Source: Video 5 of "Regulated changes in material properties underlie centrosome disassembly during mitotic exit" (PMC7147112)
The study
The authors use FLUCS, in which a repeatedly scanned 1,455-nm infrared laser drives local flows in the cytoplasm, to push on centrosomes inside living one-cell C. elegans embryos and probe the mechanical properties of the pericentriolar material (PCM) at different cell cycle stages.

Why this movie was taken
It is the telophase example in a set of films applying the same high flow (40 mW) at different stages of mitosis. No drug or RNAi is mentioned. Green is SPD-5, the main PCM scaffold protein (GFP::SPD-5 in the caption; the main text describes mMaple::SPD-5); magenta is mCherry::histone H2B, marking chromosomes; grey appears to be bright-field. Single panel, single confocal plane. The flow line (30 µm scan) is aimed through the middle of one centrosome; the other is not targeted. The scan path and the flow on/off times are not marked in the frames seen. Images were taken every 2 s; the printed clock (read as min:s) runs from 00:00 to 01:34. No scale bar is visible.

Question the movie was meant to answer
How does the PCM of a centrosome in telophase respond, if at all, to strong flow through it, compared with the untargeted centrosome?

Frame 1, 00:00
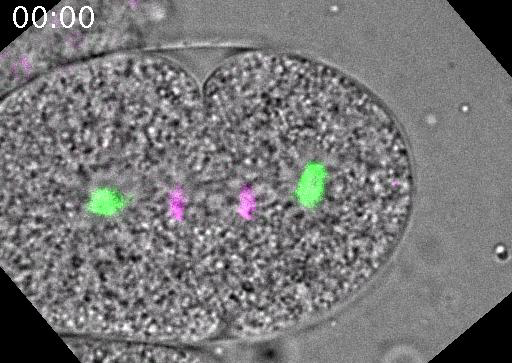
The embryo is finishing its first division. Two compact H2B-marked chromatin masses have already separated, each facing its own SPD-5-rich centrosome, and the cleavage furrow has cut deeply into one side while barely indenting the other. This places the cell in late anaphase to telophase. The cell past the furrow toward the nearer pole looks like the smaller daughter, so it is probably the posterior one, P1.

Each centrosome is a centriole pair, too small to see here, wrapped in PCM. SPD-5 forms the PCM scaffold, which holds microtubule-nucleating proteins and must resist the pull of cortical dynein on astral microtubules. From other work, PLK-1 phosphorylation and SPD-2 promote scaffold growth before anaphase; later, PP2A-dependent dephosphorylation and cortical pulling help take it apart. The experiment asks whether this late scaffold still holds together when cytoplasm is driven through it, with the second centrosome as an internal control.

Both scaffolds are still single, continuous masses. The anterior one is compact, whereas the presumed posterior one is stretched across the spindle axis. Stronger posterior cortical pulling commonly flattens this centrosome, so its shape need not reflect imposed flow, though the flow timing is unmarked. It is therefore the baseline against which later deformation should be judged.

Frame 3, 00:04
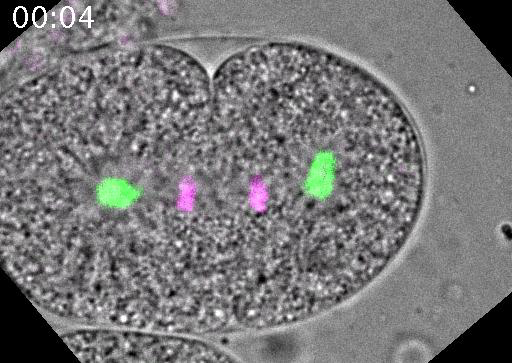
The spindle and both PCM scaffolds come through these four seconds largely unchanged. The H2B-marked chromatin masses and the two centrosomes keep almost the same spacing, and the posterior scaffold remains one continuous plate stretched across the spindle axis, as expected if astral pulling still flattens it.

The one suggestive change is in the anterior SPD-5 scaffold, which now ends in a clearer point facing its chromatin. A faint extension was already there at the start, so this may be PCM drawn out by spindle microtubules or, if flow has begun, the first strain on a softening scaffold. It cannot yet be assigned to flow, because between 2 and 4 s the whole embryo shifts and refocuses, and both SPD-5 and H2B brighten together; that brightening should not be read as recruitment.

Radial streaks around the anterior centrosome, now easier to see, probably mark its microtubule aster, suggesting it is still anchoring microtubules.

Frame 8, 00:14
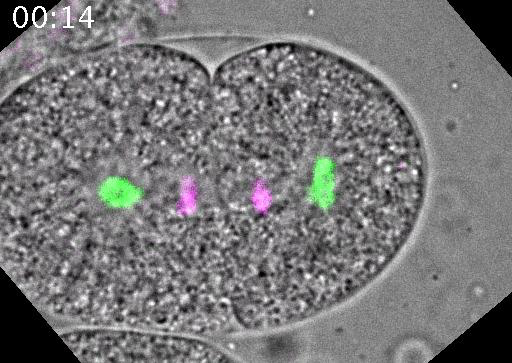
The posterior PCM is slowly changing shape without breaking. Its SPD-5 scaffold goes from a tilted, broad plate to a narrower, slightly longer one lying more squarely across the spindle axis, and it drifts along its own length, away from the leading furrow, relative to its chromatin. The change builds over several frames, with an uneven edge appearing on the chromatin-facing side. Opposed pulling by cortical dynein on astral microtubules would stretch a yielding scaffold this way.

The cytoplasm is circulating gently too. Granules beside the lower part of the plate creep in the same direction as its drift, while those under the posterior cortex run faster the other way, toward the leading furrow. Cortical flow into a furrow, with a return through the cell interior, would do this; so would weak imposed flow. Some narrowing could also be tilt within the single confocal plane.

The anterior scaffold stays compact and its chromatin-facing point becomes no longer, which weakens the idea that flow was starting to draw it out.

Cytokinesis continues: the lagging side of the furrow now folds clearly inward, while the leading side advances little. Such one-sided-first furrowing is common in this zygote.

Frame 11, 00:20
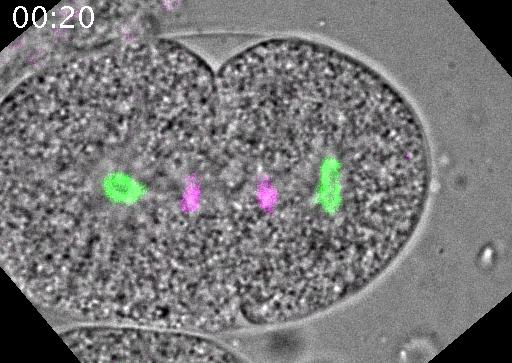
Both PCM scaffolds now look thinner inside while their outlines stay whole, which may be an early sign of telophase disassembly. The centre of the anterior SPD-5 mass dims gradually after 14 s, leaving a brighter rim by 20 s, and the interior of the posterior plate has become mottled. In other studies of C. elegans embryos, holes appearing in the SPD-5 matrix mark the start of PCM rupture, before it breaks into packets (PMC6684319). A small embryo shift at 20 s could exaggerate the hollow through a change in focal plane, so it needs to persist. Because it appears in both centrosomes, flow through only one is an unlikely cause.

The posterior plate stays intact and lengthens slightly across the spindle axis, with a faint SPD-5 spur persisting on its chromatin-facing side, consistent with local pulling. Granules under the posterior cortex still move toward the leading furrow while those beside the plate creep the other way. This circulation is fading by 20 s, so it is unlikely to be a strong flow aimed through the scaffold.

Cytokinesis continues: a thin membrane line now extends inward beyond the leading cleft, and the lagging fold curls more strongly.

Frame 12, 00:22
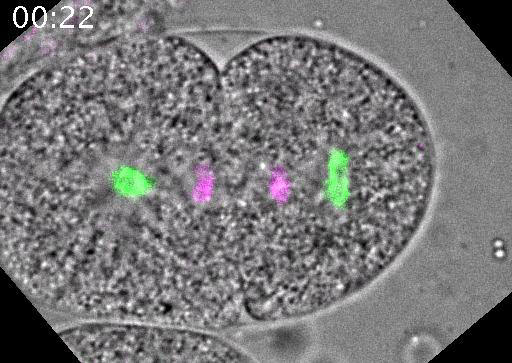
The early hollowing of the anterior PCM partly reverses in this frame: SPD-5 again nearly fills the scaffold, with only faint mottling. The dim centre had built up over several seconds, but it fills in as the embryo shifts, so a change of focal plane is the likelier explanation and disassembly is not yet established. The posterior scaffold remains one continuous plate of about the same length. Its interior is still mottled, which leaves slight loosening possible, but its chromatin-facing spur is fainter.

The whole embryo shifts again over these two seconds. Furrow, SPD-5 and H2B move in the same direction by increasing amounts, and both chromatin masses keep their mutual spacing. Graded lags like this are best explained by signals recorded one after another during the movement, so the chromatin offset is not evidence of cytoplasmic flow or chromosome movement.

Radial streaks around the anterior centrosome are clearer, suggesting that its PCM still anchors a large aster. Neither scaffold shows clear flow-driven deformation, and the furrow makes no clear advance.

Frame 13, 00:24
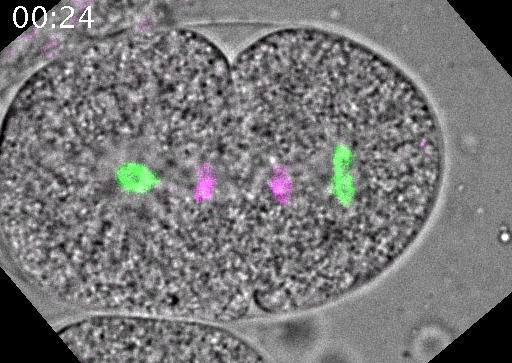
Neither PCM scaffold yields clearly over these two seconds; most of the displacement is the whole embryo moving. The furrow tip, lagging fold, posterior cortex and a bright granule beside the posterior chromatin all shift together, so the cytoplasm is carried along with the cell rather than driven past it. SPD-5 follows only partway and H2B hardly moves, completing the sequence that began at 22 s, as expected if the signals are recorded one after another during the movement.

The posterior SPD-5 plate keeps its length and continuity, but it is slightly narrower, with a shallow waist and a dim patch toward the pole. This could be a locally weaker part of the scaffold under astral pulling, or a slightly different optical section. The anterior scaffold stays filled and its chromatin-facing point is sharper again. That point has come and gone before, so it is weak evidence of new strain. The furrow does not visibly advance relative to the cell.

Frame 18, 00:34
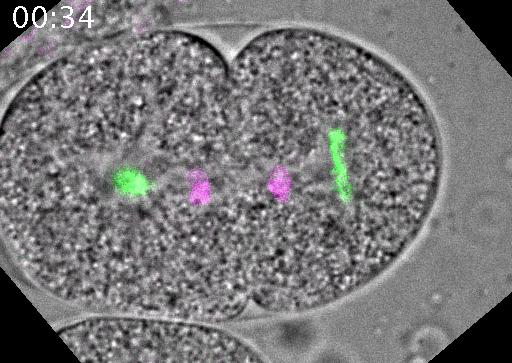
The posterior PCM is now clearly yielding as cytoplasm begins to stream through its region. Over ten seconds its SPD-5 scaffold lengthens by roughly a fifth and thins into a slender, tilted bar, yet stays continuous. At the same time granules beside the bar start moving along it toward the leading furrow, curl under the cortex and return down beside the furrow. By 32–34 s they reach about 0.15 µm per second, assuming an embryo about 30 µm wide. The anterior cell shows no such vortex, so this is probably the imposed flow, with the posterior centrosome as its target; furrow-directed cortical flow alone would be expected on both sides of the furrow.

The granules run faster beside the bar's leading-furrow end than beside the other, and the bar follows suit: the first end advances most, the other only slightly. A flow that is uneven along a soft scaffold would stretch it this way, although uneven cortical pulling could add to it. The shallow waist at 24 s did not become a break; thinning spread along the plate, as in a ductile material.

The anterior scaffold stays compact and its chromatin-facing point shortens. It and its chromatin drift slightly the opposite way, which suggests some spindle rotation.

The lagging furrow opens from a curled fold into a distinct notch, so cytokinesis continues.

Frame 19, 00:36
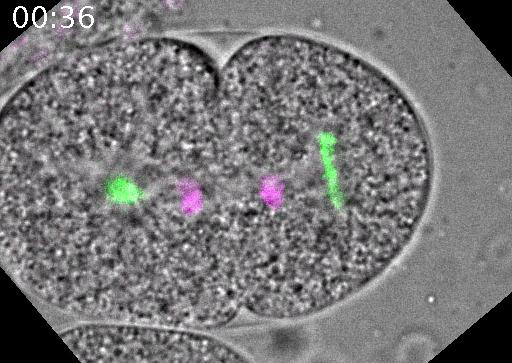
The posterior PCM keeps yielding in a moving cytoplasm, while the anterior one moves only with the cell. Most displacement here is another whole-embryo shift, and this time the furrow, both H2B masses and the anterior SPD-5 scaffold travel almost equally. The posterior scaffold does not quite follow. Its end nearer the leading furrow lags toward that furrow, so the bar tilts slightly more, while its far half tapers to a narrower tip. The anterior scaffold, imaged in the same channel, shows no such lag, which argues against a recording delay.

The added length is only a few percent, close to measurement noise, but it continues the earlier direction, and SPD-5 stays continuous. Relative to the cell, granules beside the bar still stream toward the leading furrow and turn back down beside it, in the same direction as the advancing end. Flow probably drags that end along, with astral pulling as a possible second force. The near end also broadens slightly toward the chromatin, perhaps where astral microtubules pull unevenly.

The membrane line below the leading cleft looks longer, suggesting modest ingression, though a focal change could contribute.

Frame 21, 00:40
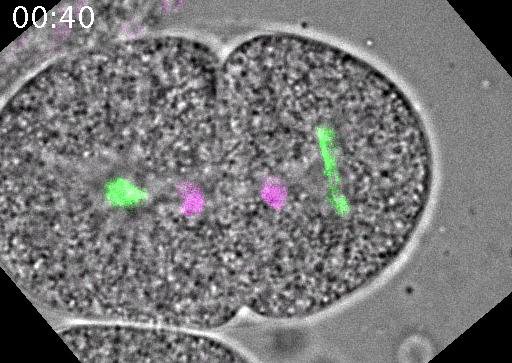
The posterior PCM is being stretched from both ends, and its strain is starting to concentrate in one place. The SPD-5 bar lengthens by roughly 15% in four seconds. The end nearer the leading furrow extends first; the far half dims, then reappears with its tip farther out. A thin, weak neck now separates a small terminal knob from the longer, brighter part, so uniform ductile thinning may be giving way to local failure, although SPD-5 still bridges the neck.

The cytoplasm streams at its strongest here. Granules beside the longer part run toward the leading furrow at about 0.15 µm per second, whereas those beside the knob have nearly lost that motion. The scaffold therefore lies in a velocity gradient that would pull its two parts apart, and the neck forms between them. Opposed dynein pulling on astral microtubules would add strain in the same sense; its share cannot be read from these frames. Refocusing at 40 s brightens SPD-5 in both centrosomes and may exaggerate the lengthening and the knob.

The anterior scaffold, outside the vortex, stays compact. Its chromatin-facing point returns, but that feature has repeatedly come and gone.

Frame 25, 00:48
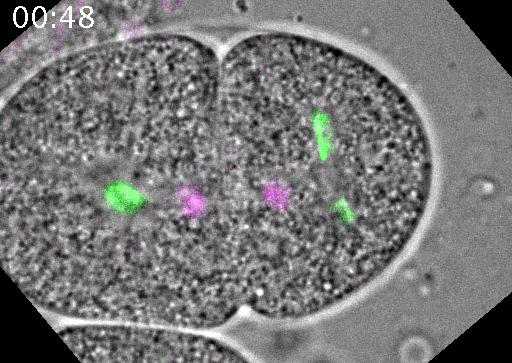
The posterior PCM breaks in two, so its scaffold can no longer hold together under the forces on it. The thin neck fails progressively: by 42 s SPD-5 barely bridges it, by 44 s only a faint thread tapers from the larger piece, and by 46 s no bridge is detectable. The gap then widens, making focal drift an unlikely explanation.

The larger fragment moves toward the leading furrow and the smaller toward the opposite side, and neither snaps back, as expected of a weak scaffold that has stretched irreversibly. The vortex in the posterior cell is still running and matches this split: granules beside the larger piece stream toward the leading furrow, while those beside the smaller one now drift the other way. Diverging cytoplasm is therefore a likely contributor to the break. Both pieces move somewhat faster than the granules beside them, so dynein pulling on microtubules still anchored to each may help, and this zygote's PCM also fragments unaided as it disassembles (PMC5829501).

The anterior scaffold lies outside the vortex and stays compact and unbroken. That contrast supports a flow contribution, though normally stronger posterior pulling could add to it.

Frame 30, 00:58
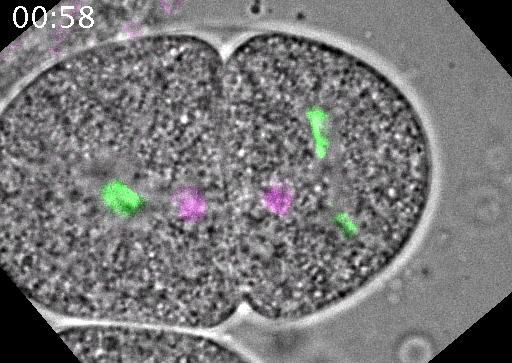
The cytoplasmic stream dies away, yet the two pieces of the posterior PCM keep separating with no sign of rejoining, so the break is lasting and no longer needs the vortex to open it. Granules beside the larger piece slow sharply around 50–52 s and are almost still by 56 s; the imposed flow has probably ended. The larger SPD-5 fragment slows with them. The smaller one moves steadily on, and the gap widens by roughly 40% over the ten seconds. Granules near the smaller piece drift the same way but more slowly, so cytoplasm carries it only partly; dynein on attached microtubules probably supplies the rest. The space between the fragments is smooth and poor in granules, probably because microtubules still fill it.

The larger fragment barely lengthens but now shows a waist before its inner tip, perhaps a second weak point, though focus could contribute. The anterior scaffold stays compact.

The H2B masses look somewhat broader and softer, consistent with early chromatin decondensation. The lagging furrow deepens slightly, and the membrane line from the leading side is clearer.

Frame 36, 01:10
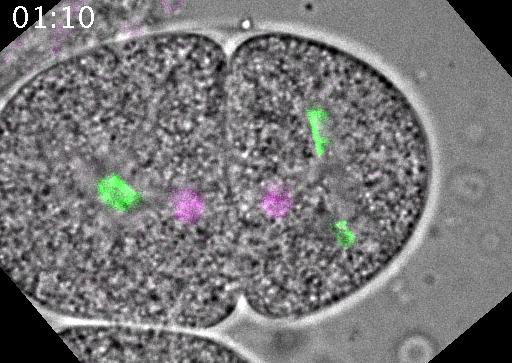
The posterior PCM fragments continue to be drawn apart, but more slowly: the gap widens by roughly 15% in twelve seconds, compared with about 40% in the previous ten. Nearly all of this is the smaller fragment travelling on toward the lagging furrow's side. Its SPD-5 turns more upright and becomes irregular, with a dim patch between two lobes, so the piece itself may be loosening. The larger fragment holds its length but thins slightly and looks ragged along one edge, as expected if the scaffold is shedding SPD-5 or still being pulled. The waist I noted there has not become a second break.

The anterior scaffold stays whole, though it shifts slightly away from its chromatin and its interior becomes patchier, perhaps the start of its own disassembly. Granules beside the larger fragment are nearly still. Those around the smaller one drift its way at about half its speed, so slow cytoplasmic movement carries it only in part and residual astral pulling is the likelier source of the rest.

Cytokinesis advances: the lagging furrow deepens and sharpens, and the membrane boundary between the daughters is more distinct. The H2B masses are rounder and softer-edged, consistent with nuclear re-formation.

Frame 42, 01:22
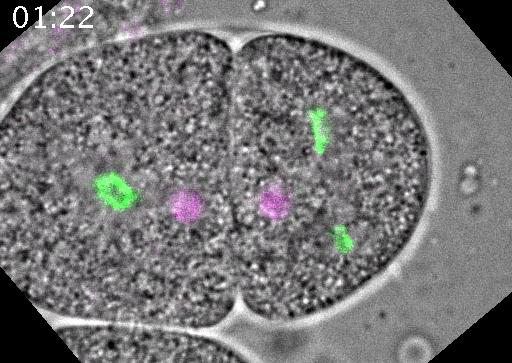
The anterior PCM is now hollowing in earnest. Its SPD-5 scaffold develops a dim centre inside a brighter rim that persists for most of these twelve seconds, unlike the brief one at 20 s, so flicker or a single focal shift no longer explains it. In other work on this zygote, outward cortical pulling and loss of mitotic phosphorylation open the weakening scaffold this way. The outline stays closed and barely widens, so the anterior PCM is probably loosening later than the posterior one, without tearing.

The posterior fragments are nearly at rest: their gap grows only about 10%, mainly through the smaller piece. The larger one stops lengthening and may shorten slightly, suggesting weaker pulling or gradual SPD-5 loss. Granules show no directed stream.

The furrow's leading side shifts posteriorly while the lagging tip hardly advances, bringing the partition closer to perpendicular. The H2B masses are rounder and more even, consistent with nuclei re-forming.

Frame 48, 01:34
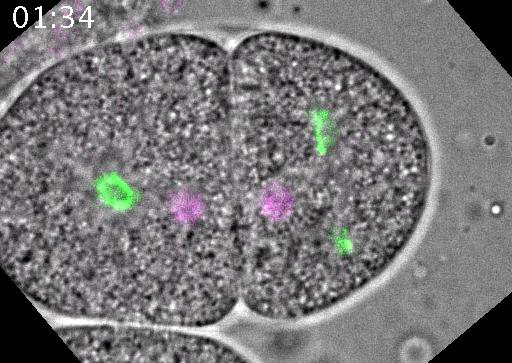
The PCM has moved from tearing to slow dissolution. The gap between the posterior fragments barely changes, so pulling on them has probably weakened or is now balanced, and they do not rejoin. The smaller fragment loses SPD-5 unevenly: its lobe toward the larger piece fades while the opposite lobe stays bright. The larger piece keeps its length but looks more diffuse on its poleward side. The anterior scaffold keeps its dim centre and closed rim throughout, confirming the hollowing without fragmentation. Cytoplasmic granules are almost still in both daughters.

Both H2B masses become fainter-edged and slightly broader, consistent with further decondensation as nuclei re-form.

Overall, the posterior scaffold stretched, necked and broke irreversibly while the anterior one stayed whole, so telophase PCM behaves as a weak, ductile material. The stretching and breaking coincided with a vortex that ran past the posterior centrosome from about 24 to 50 s and was absent from the anterior cell, so the posterior centrosome was probably the target and flow probably drove much of the damage. Stronger posterior pulling and natural disassembly may have helped, because the scan line is unmarked and the pieces kept separating after the vortex stopped.

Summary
The PCM is an SPD-5 scaffold that surrounds the centrioles and anchors astral microtubules while cortical dynein pulls on them. It must be strong in mitosis and then come apart. From other work, PP2A-dependent dephosphorylation and cortical pulling together drive that disassembly (PMC5829501).

At 00:00 the zygote is in late anaphase to telophase, with both scaffolds whole and the presumed posterior one already flattened across the spindle axis. The posterior scaffold narrows and lengthens slowly to 00:24. Cytoplasm then starts to stream past it toward the leading furrow, curling under the cortex and back down beside the furrow. As this vortex builds to about 0.15 µm per second (embryo width taken as 30 µm), the scaffold stretches into a slender bar by 00:36, necks at 00:40, and by 00:46 no SPD-5 bridge is detectable. The stream fades around 00:50. The unequal fragments go on separating, mainly by movement of the smaller one, and slow nearly to rest by about 01:22. They neither recoil nor rejoin, and the smaller loses SPD-5 unevenly by 01:34. The anterior scaffold stays in one piece and hollows persistently only from about 01:10–01:22. Meanwhile the furrow closes in from both sides, a boundary forms between the daughters, and the H2B masses round up and spread, consistent with nuclear re-formation.

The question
The movie answers this fairly well. The posterior telophase PCM stretched, thinned, necked and broke lastingly during a vortex that ran through the posterior cell from about 00:24 to 00:50. The anterior PCM, outside the vortex, stayed whole and hollowed later. The posterior centrosome was therefore probably the target, and telophase PCM is weak and ductile: it does not spring back. In the other films of the set, one metaphase centrosome only elongates and stays whole over a minute, whereas one anaphase centrosome splits, each beside a rounder, intact partner.

The share of flow is not settled. The scan line and timing are unmarked, the pieces kept separating after the stream stopped, and the anterior centrosome is an imperfect control because posterior pulling is about 1.5-fold stronger and posterior PCM normally deforms along the embryo's short axis (PMC5829501), the same direction as this stretch. An untargeted telophase embryo is needed.

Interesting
1. The posterior scaffold breaks off-centre into unequal pieces that both persist to 01:34. Each may hold one of the separating centrioles, or the smaller may be a PCM packet without one. The unequal break is clear; centriole content is unknown. Imaging a centriole marker such as SAS-4 with SPD-5 and tubulin would test this and show whether each piece anchors microtubules.

2. The fragments keep separating after the stream has died, then slow. Cytoplasm cannot coast, so another force must act: probably residual astral pulling, plus a slow drift that carries the smaller piece at about half its speed. The timing is well supported, the force is not. Depleting GPR-1/2, or severing astral microtubules by laser just after flow ends, would test it.

3. The anterior scaffold hollows while its outline stays closed, so its interior may weaken or lose SPD-5 before its rim. Holes in SPD-5 mark the start of rupture in other C. elegans work (PMC6684319). I am moderately confident, since a single plane could mislead. Z-stacks with SPD-2 and PLK-1 markers, with and without PP2A inhibition, would test it.

